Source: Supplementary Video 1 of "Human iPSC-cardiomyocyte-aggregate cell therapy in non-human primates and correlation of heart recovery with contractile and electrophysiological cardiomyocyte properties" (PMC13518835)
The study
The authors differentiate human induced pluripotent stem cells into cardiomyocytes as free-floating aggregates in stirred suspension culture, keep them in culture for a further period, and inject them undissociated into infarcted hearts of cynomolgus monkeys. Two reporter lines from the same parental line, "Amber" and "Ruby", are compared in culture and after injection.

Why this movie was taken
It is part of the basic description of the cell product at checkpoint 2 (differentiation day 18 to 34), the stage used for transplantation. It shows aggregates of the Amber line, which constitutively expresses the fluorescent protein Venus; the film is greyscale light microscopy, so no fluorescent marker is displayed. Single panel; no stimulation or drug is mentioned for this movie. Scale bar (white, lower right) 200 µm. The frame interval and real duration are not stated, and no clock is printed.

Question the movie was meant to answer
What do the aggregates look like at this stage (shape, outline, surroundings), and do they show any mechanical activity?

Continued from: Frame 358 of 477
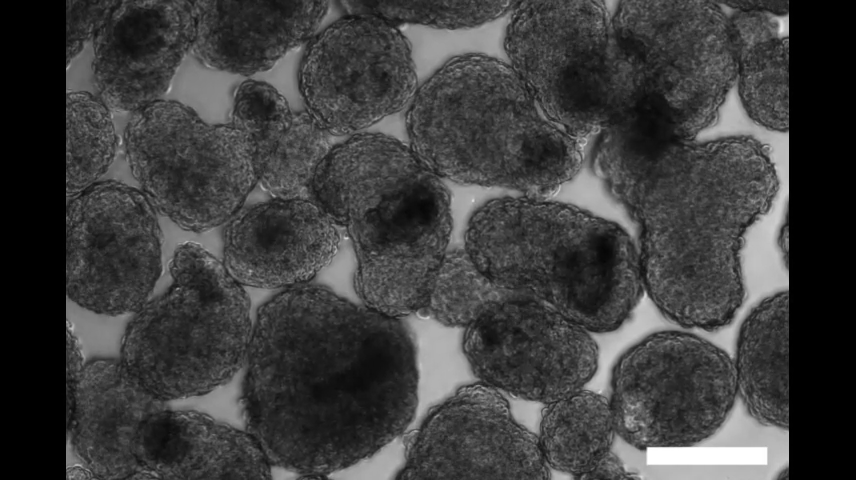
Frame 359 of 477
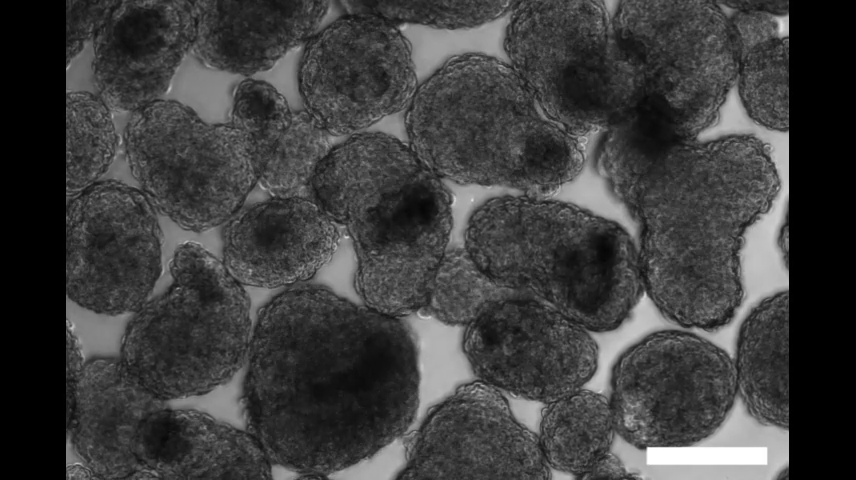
No new contraction occurs here: the recording restarts exactly where a 119-frame loop predicted. Between adjacent frames the waisted aggregate's upper lobe shifts outward and its partner's out-of-focus flank draws several micrometres closer, taking the pair straight from its relaxed shape to the partly contracted one of the opening. Rims of separate aggregates, including the domed one and the oval one near the centre, also shift. Independently paced tissues would not be expected to do this together three times at identical spacing.

The biological evidence therefore comes from one short clip. In it the pair finishes relaxing from an earlier twitch, then contracts twice, with onsets about 53 frames apart. The domed aggregate also twitches twice, about 55 frames apart but out of step with the pair, and the elongated group steps near frames 4 and 62. That fits spontaneous, separately timed pacemakers, but two onsets per tissue cannot establish regular rhythm, and without a clock they give no rate. Rims stay continuous, so the tissue apparently deforms without tearing.

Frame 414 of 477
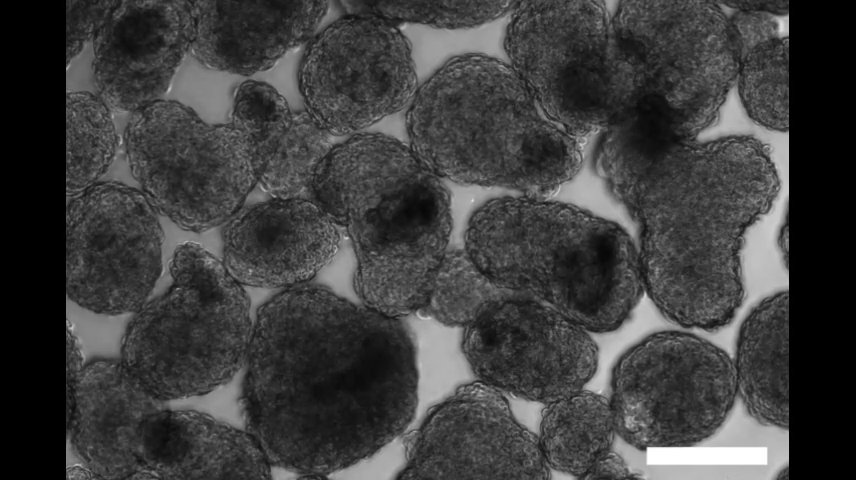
The waisted aggregate and its partner replay the opening beat, so this adds no independent contraction. The partner's out-of-focus flank eases outward over the first part, partly as calcium is cleared and cross-bridges let go, and the pair then rests. From about frame 397 the lower lobe's free edge draws in, the flank moves back and the overlap thins to uncover the border beneath, fitting a fresh calcium release and shared sarcomere shortening.

The pair stays shortened until about frame 412 and then starts to release; by the end the lower lobe has regained about half of its travel, while the flank is still partly drawn in. Shortening thus far outlasts its rapid onset, consistent with calcium staying high for a while before removal.

Neighbouring aggregates move too, but at other moments: the dark aggregate at the field edge twitches around frames 394–410, and the domed one pushes its dome out at about frame 405. There is still no sign of field-wide coupling.

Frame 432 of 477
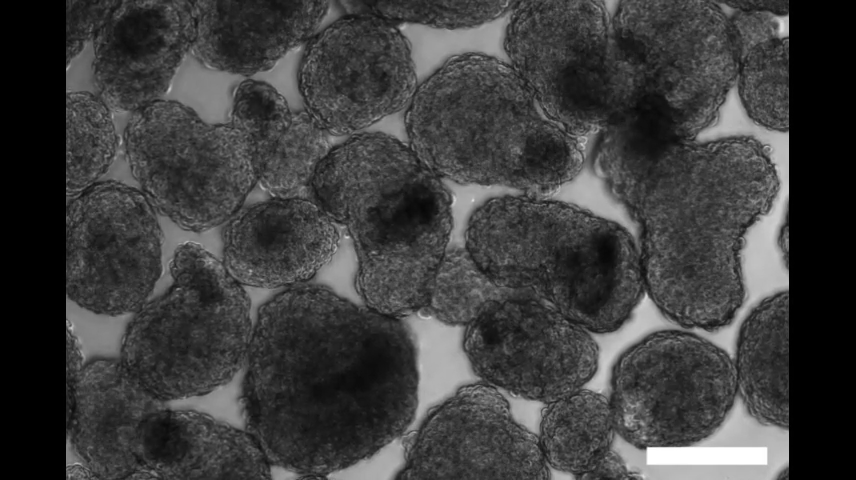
The elongated aggregate probably contracts again, replaying the step seen at the same lag after the previous restart, so this is no new beat. After a quiet start, it shifts by about 2 µm within a few frames near frame 420, uncovering the fold beside the small out-of-focus aggregate. It then holds that shape, as expected if calcium-triggered cross-bridges stay engaged until calcium is cleared. Its release is not yet visible.

The central waisted aggregate across the gap steps in the same few frames. The far flank of its lower lobe draws inward by about 2 µm and its waist deepens, which a simple push from the elongated aggregate would not explain. It probably shortens itself, perhaps through electrical coupling within the touching group, though tilting remains possible.

The large waisted aggregate and its partner complete their relaxation in the first few frames and then barely move, which keeps the two groups' timing separate. The domed aggregate releases and the bud of the large rounded aggregate moves out during the same interval, each on its own schedule.

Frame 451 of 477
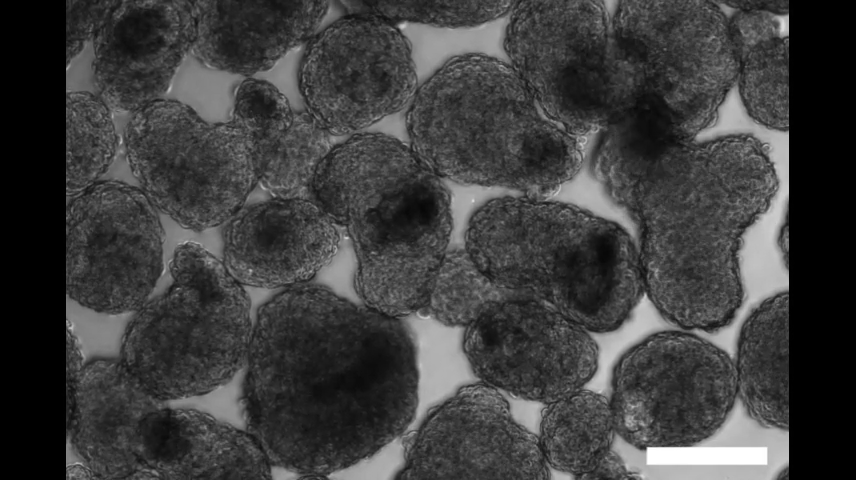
The waisted aggregate and its partner contract again, replaying the onset of frames 213 and 332 at the same lag after the restart, so this adds no independent beat. The lobes hold still for almost the whole interval; from about frame 450 the upper lobe swings outward, the lower lobe's free edge draws in by 2–3 µm, the flank reverses inward and the thinning overlap exposes the border beneath. A long rest broken by such rapid movement again fits a pacemaker potential reaching threshold and triggering calcium release across coupled cells. Relaxation is not yet visible.

The elongated group relaxes earlier in the interval. The central waisted aggregate moves back by 1–2 µm around frames 437–441, and the elongated aggregate slides back more gradually, by nearly 2 µm. The group's shape change is therefore reversible, as expected of a twitch followed by calcium clearance, although tilting back cannot be ruled out. Recovery is almost complete before the large pair starts to contract, which supports separate timing of the two groups.

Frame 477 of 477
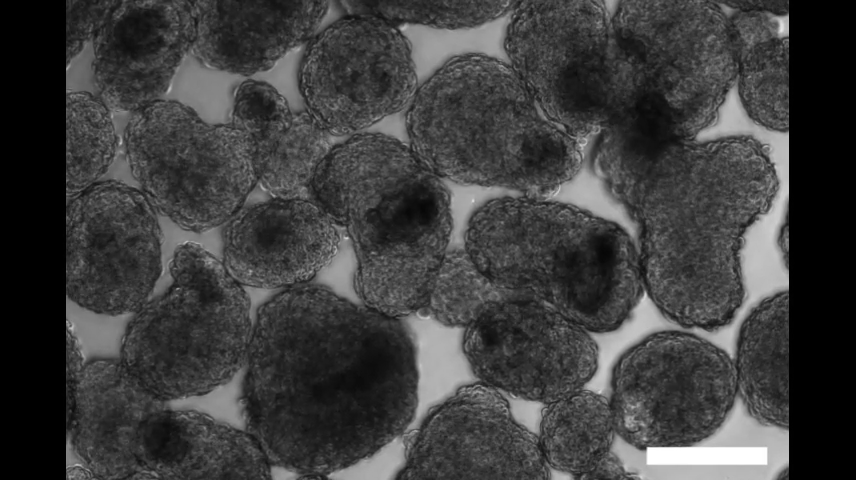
The waisted aggregate and its partner hold their contraction, then relax, as in the earlier passes. The pair stays near its shortened shape for about half the interval; around frames 465–468 the upper lobe draws in, the lower lobe's free edge moves out by about 3 µm and the flank retreats. A sustained shortening followed by fairly quick cross-bridge detachment, once calcium is cleared, fits best. The domed aggregate makes its own twitch meanwhile: its dome moves out near frame 460 and is back by the end.

The film ends at the close of a fourth pass through the same clip, so it adds no new beat. Overall, these compact, smooth-rimmed cardiomyocyte microtissues show spontaneous, reversible twitches in many aggregates, each touching group with its own timing, without visible tearing or shedding. Rate, regularity and electrical coupling remain undetermined. The quieter aggregates, such as the largest dark one, cannot be called inactive, because weak shortening or movement along the viewing axis would be hard to see.

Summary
These cardiomyocyte microtissues very probably pace themselves: membrane depolarisation triggers calcium release, sarcomeres shorten and junctions transmit force through the tissue. The film is one clip of about 119 frames played four times, with restarts at frames 121, 240 and 359, so later passes add no new beats.

Within the clip, the large waisted aggregate and its partner are finishing a relaxation in the first three frames, then contract at about frames 40–56 and 93–109. Each time the lower lobe's edge draws in by 3–4 µm and the partner's out-of-focus flank by 9–10 µm. Onset and release each take only a few frames, with a plateau of about 15 frames between them.

Many other aggregates make similar steps of 2–3 µm on their own schedules. The domed aggregate twitches at about frames 48–63 and 103–118, a dark one at the field edge at 37–52, and the bud of the large rounded one from 68, with its return starting near 80. The elongated aggregate shifts from frames 3–5 to about 20 and again from 62, when the central waisted one steps with it. Rims stay unbroken.

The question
At this stage the aggregates are compact, round to oval or bilobed, and mostly about 120–300 µm across. Their rims are continuous and finely scalloped, and the medium holds few loose cells (frame 1, unchanged in frames 120 and 477). The movie answers this part clearly.

It also shows mechanical activity without any stated stimulus: abrupt, held and reversible movements in many aggregates. Stage drift cannot explain movements that differ in time and direction, although touching tissues may push one another. The paper's companion film of the Ruby line supports the reading: its aggregates show repeated calcium flashes that are not synchronised across the field. Rate, force and the exact fraction of beating Amber aggregates remain undetermined, and calcium was not measured here.

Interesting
First, touching groups move at different times: the elongated one about 30 frames before the large pair. Apparent contact may not yet provide electrical coupling. In other work, cardiac spheroids fused in culture formed an electrical syncytium within 7 hours [PMC5929561], so these contacts may be recent, or only overlaps in depth. I am confident about the timing, less so about real contact. Voltage imaging with connexin-43 staining, and following cultured pairs over hours to days, would test this.

Second, intervals between repeats seem to differ: about 53 frames for the large pair, 55 for the domed aggregate and 73 for one at the field edge. Each probably has its own pacemaker rate, but two beats apiece leave regularity open. Longer, time-stamped recordings would settle it.

Third, the partner's flank makes an extra outward spread near frames 13 and 84, in step with a further aggregate overlapping it and out of step with the pair's own beat. A neighbour's twitch probably tugs it. In other cardiac spheroids, mechanical linkage under compression can synchronise beating without direct contact [PMC8313529], yet these neighbours stay out of step. Confidence is moderate; calcium imaging with separated and touching pairs would show which tissue is active.

